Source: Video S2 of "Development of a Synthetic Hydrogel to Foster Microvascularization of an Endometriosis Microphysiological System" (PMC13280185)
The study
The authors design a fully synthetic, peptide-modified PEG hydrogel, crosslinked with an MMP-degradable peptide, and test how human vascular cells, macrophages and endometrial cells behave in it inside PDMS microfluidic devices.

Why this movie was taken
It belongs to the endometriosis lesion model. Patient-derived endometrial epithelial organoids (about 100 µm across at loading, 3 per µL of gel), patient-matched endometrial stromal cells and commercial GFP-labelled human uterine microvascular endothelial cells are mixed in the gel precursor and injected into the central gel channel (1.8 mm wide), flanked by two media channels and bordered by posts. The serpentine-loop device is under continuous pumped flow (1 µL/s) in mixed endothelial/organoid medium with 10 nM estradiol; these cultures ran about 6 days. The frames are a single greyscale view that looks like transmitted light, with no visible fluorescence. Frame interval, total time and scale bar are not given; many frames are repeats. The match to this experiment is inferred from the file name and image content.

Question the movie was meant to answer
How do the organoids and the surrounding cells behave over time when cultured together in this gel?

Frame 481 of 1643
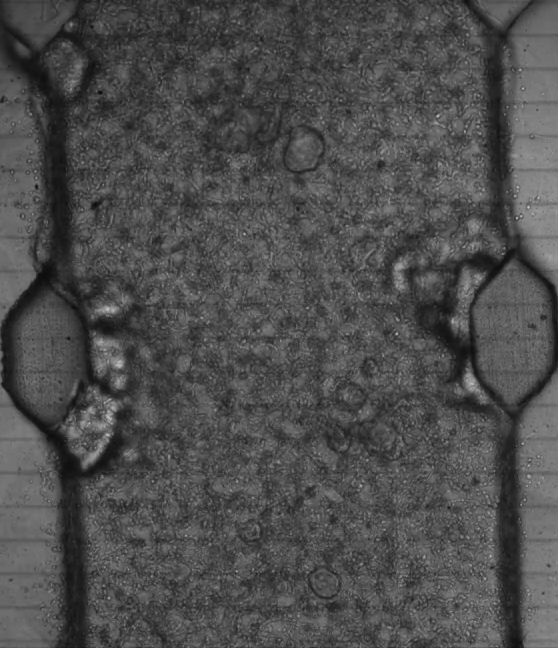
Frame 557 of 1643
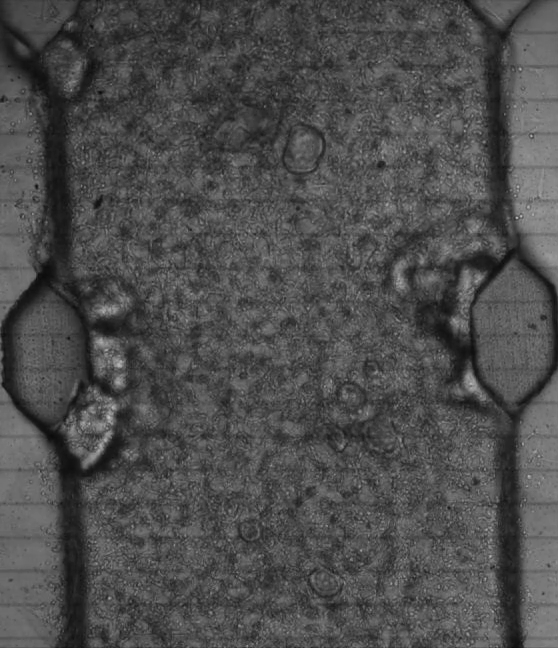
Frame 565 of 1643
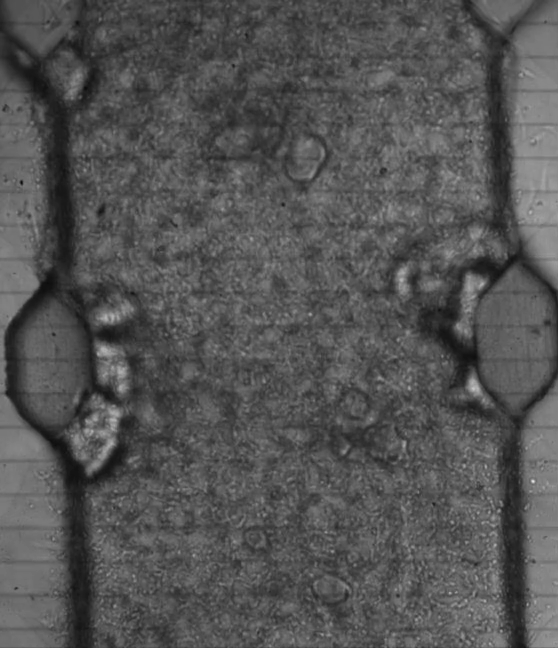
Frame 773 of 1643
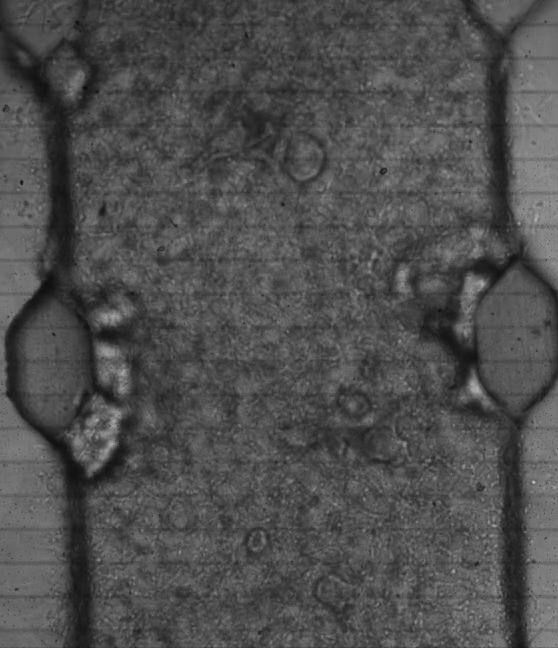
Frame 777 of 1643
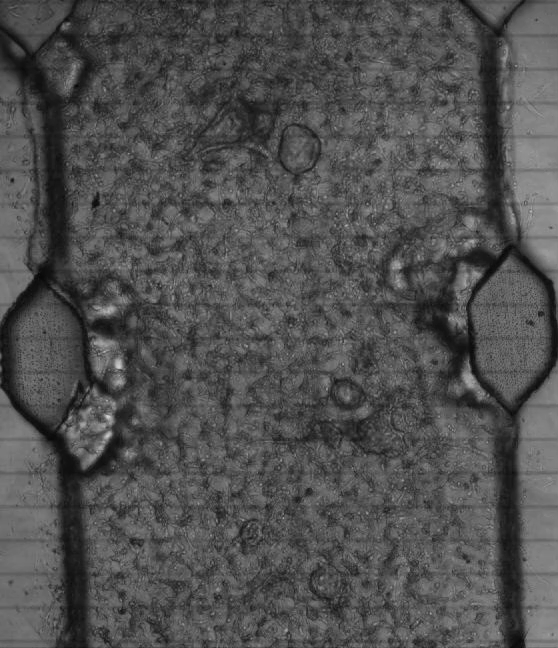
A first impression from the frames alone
Adjacent organoids take opposite fates: one inflates, the other condenses to a dark, stranded core. Seen: two organoids sharing medium, gel and neighbourhood diverge. One keeps a continuous wall and ends at roughly twice its starting width. The other folds, becomes angular, gains a dark core and sends out tapering strands. Inference: the cause must be local or intrinsic, such as epithelial sealing, polarity, stromal coverage or cell death, because bulk medium and estradiol are nearly the same for both. In a lesion model this variation matters because averaged readouts would hide it.

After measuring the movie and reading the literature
Neighbouring uterine organoids: one swells, one collapses
In a single movie, a hollow uterine organoid roughly doubles in width while a cluster of three vesicles touching it swells, deflates and gives way to a dark mass with strands; what that mass is, and why the two differ, was not tested.

The limits come first. This is one adjacent pair in one movie, unlabelled and in one focal view. Cell type, viability and depth could not be tested, and the one timing test of a stromal cause did not support it.

What is seen is real. A hollow cyst roughly doubles its width (28 to 55 px; area 3.75-fold in one tracing, 4.2-fold in another). The body touching it deflates and is replaced by a dark mass 47% below local background, where controls vary by 6-8%. Against the strictest control this becomes exceptional only by frame 787. Refocusing occurs, but darkening continues between the jumps.

The description needs correction. The collapsed 'organoid' began as three vesicles in a chain. They packed, swelled, dented the cyst and started deflating around frames 349-406, earlier than stated; strong darkening followed. The main strand lies along the body's former margin. Five dark masses form in the field, two without a visible vesicle beforehand, so the dark core cannot be assumed to be condensed epithelium.

There are more than two outcomes. Of seven bodies, three collapse or lose their outline by eye, two grow by measurement, one plateaus and darkens, and one merely becomes clearer late. The lower-left body grows despite dark material attached to it, and the large cyst grows beside the dark mass. These count against contact deciding fate. The bottom cyst's loss was not captured by a ring score.

I therefore favour local loss of lumen pressure followed by compaction, degeneration or overgrowth, at about 0.40. Stromal contact remains a rival at 0.25, and depth at 0.20. The first reader's statement that the cause must be local or intrinsic assumed equal medium access and depth, so it cannot be decided here.

The source paper does not report the divergence in the sections read. It cites this movie for growth and plots only growth (Figure 7E, S15D). Figure 6 and S13 contain fluorescent networks without organoids and cannot test dark masses.

The kind of event is known. Mouse liver organoids contacted by mesenchyme collapse while others in the same drop grow; other epithelial organoids swell, collapse, fuse and degenerate. What remains new is one human endometrial example in a synthetic vascular gel. It is a modest caution that mean growth can omit individual losses, not evidence for a mechanism. Video S1 has no organoids, so repetition was not testable.

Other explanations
1. Contact with gathering, contractile stromal cells drives collapse (0.25). For: 3 of 5 dark foci are at collapsing bodies and 2 form without a visible vesicle; medium omits A8301 and Y-27632; mesenchyme contact collapses mouse liver organoids. Against: in the triplet darkness follows deflation; two growing bodies have dark material alongside; the dark spot by the bottom cyst passed the control 5% level (-24 to -29, frames 391-553) but not the control minimum before its outline faded; no labels.
2. Depth or slow focus change: dark material or an organoid at another depth (0.20). For: single view, refocusing, foci without precursors. Against: folding and darkening continue between jumps and the core persists across several focus settings.
3. Epithelial transition or invasion from the organoid (0.10). For: TGF-beta inhibitor left out, strands reach the core. Against: main strand follows the former margin; no markers.
4. Display or video artefact (below 0.03): change is about six control SD in the disc test. Remainder: mixtures or unknown.

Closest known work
PMC8577825 (opened) is nearest: mouse liver ductal organoids contacted by labelled mesenchymal cells collapse while uncontacted ones in the same drop and medium grow. Same: opposite fates under shared conditions. Differs: mouse liver, Matrigel, contact shown, 24 h imaging. What is left as new: one unlabelled example in human endometrial organoids in a synthetic vascular gel, with contact not shown.
PMC7903752 (opened by passages): pancreas and cholangiocarcinoma organoids show size oscillation, collapse, fusion and degeneration. Same: individual swelling and collapse. Differs: no stromal co-culture or dark mass in the passages read.
PMC10805323 (opened by passages): fibroblast contact and contractility fold mammary organoids; lumen kept.
PMC11299152 (opened): only reference-list passages came back, so not a real test. PMC12864149, PMC10141529, PMC9645660: not opened, abstract openings only.

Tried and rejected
Retracted from my first report: that the central cyst shrinks (it plateaus); that stromal contact is the best explanation; that cyst loss at the bottom is more than a visual reading. A check contours for central, lower-left and top were misplaced; a check 'centre' and 'centre ring' values were also at the wrong position and are not used; a check repeats central and lower-left at correct positions. Synchronous deflation of all cysts: rejected, the cyst's first apparent dip (about 22%) fell to 11% with a smoother contour and the bottom cyst changed only 775 to 731 px (331-439). Clustered-versus-isolated rule: both groups collapse but so, by eye, does 1 isolated cyst; too few. Focus jumps as sole cause of the core: rejected, it deepens between jumps.

